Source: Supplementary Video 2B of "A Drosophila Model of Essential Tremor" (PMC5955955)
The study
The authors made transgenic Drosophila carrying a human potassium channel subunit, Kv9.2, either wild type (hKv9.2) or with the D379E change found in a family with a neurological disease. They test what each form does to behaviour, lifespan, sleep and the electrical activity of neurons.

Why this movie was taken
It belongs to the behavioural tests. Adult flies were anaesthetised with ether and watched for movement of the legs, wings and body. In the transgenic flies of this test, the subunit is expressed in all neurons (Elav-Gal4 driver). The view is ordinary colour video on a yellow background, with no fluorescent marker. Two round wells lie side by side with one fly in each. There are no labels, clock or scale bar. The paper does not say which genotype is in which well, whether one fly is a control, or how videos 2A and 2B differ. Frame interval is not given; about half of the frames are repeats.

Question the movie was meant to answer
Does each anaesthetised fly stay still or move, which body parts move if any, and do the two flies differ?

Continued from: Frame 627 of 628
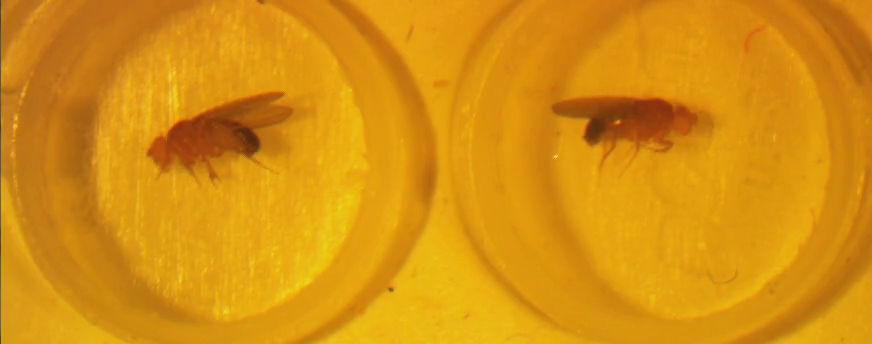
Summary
Motor neurons in a fly's thoracic ganglia drive its leg muscles, and voltage-gated potassium channels end their action potentials and limit repetitive firing. Ether suppresses most of this output: both flies stay recumbent, with no righting, stepping or wing beating. The right-hand fly nevertheless shows two kinds of movement. One hind leg twitches by about 2 to 5% of body length, with peaks often six to eight frames apart (about frames 25–91, 155–179 and 243–267), while its middle leg stays still. Larger jerks swing the hind legs and tip the body: a pivot of about five degrees at frame 105, rocking by one to two degrees until 127, further jerks by 127 and 135, and a swing of both hind legs at 269 that ends when the body tips back at 281. The displaced hind leg returns ever more slowly until about frame 179, and a smaller return follows frame 281, probably by passive joint and muscle forces. The right-hand fly is then calm from about frame 307. The left-hand fly moves one probable front leg: a small bend at frame 67 that slowly relaxes, then a slip at 559 and a swing of about 40 degrees at 581. Bursts of motor neuron firing probably caused these movements, but firing was not recorded.

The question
Partly. Neither fly stays completely still. The right-hand fly twitches a hind leg, swings both hind legs and rocks its body, repeatedly up to frame 281; the left-hand fly moves a single leg, clearly at frames 67 and 581. Neither beats its wings or shows vigorous shaking. The flies differ in which legs move and how often, with one fly per well, so that difference could be chance or unequal ether depth. The movie cannot link it to wild-type or D379E hKv9.2, because the genotypes are unknown. Repeated frames and an unknown frame rate prevent a reliable twitch frequency.

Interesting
1. The right-hand fly's hind-leg twitches are fairly regular within bouts and precede the large swing at 269. A few hind-leg motor neurons may burst repeatedly until both legs are recruited; in Eag mutants, repetitive motor neuron firing shakes the legs [PMC5358448]. High confidence in the twitches, low in the cause and rate. Test: record hind- and middle-leg muscles at a true frame rate, then cut the leg nerve.

2. The body tips and springs back after both large bouts while the hind feet stay almost in place. Legs pushing against the floor could explain this, as could trunk muscles. Moderate confidence in the pattern, low in the cause. Test: film tethered flies with legs free, with motor neurons silenced or active.

3. Both flies here move much less than the two in companion Video 2A, where the same measure finds movement at the hind legs and abdominal tip in most steps. The flies in 2A also have red eyes and these have paler orange eyes, so the videos probably show different stocks; which genotype each is remains unknown. Moderate confidence in the difference, low in its meaning. Test: film many genotyped flies blind at controlled ether dose.

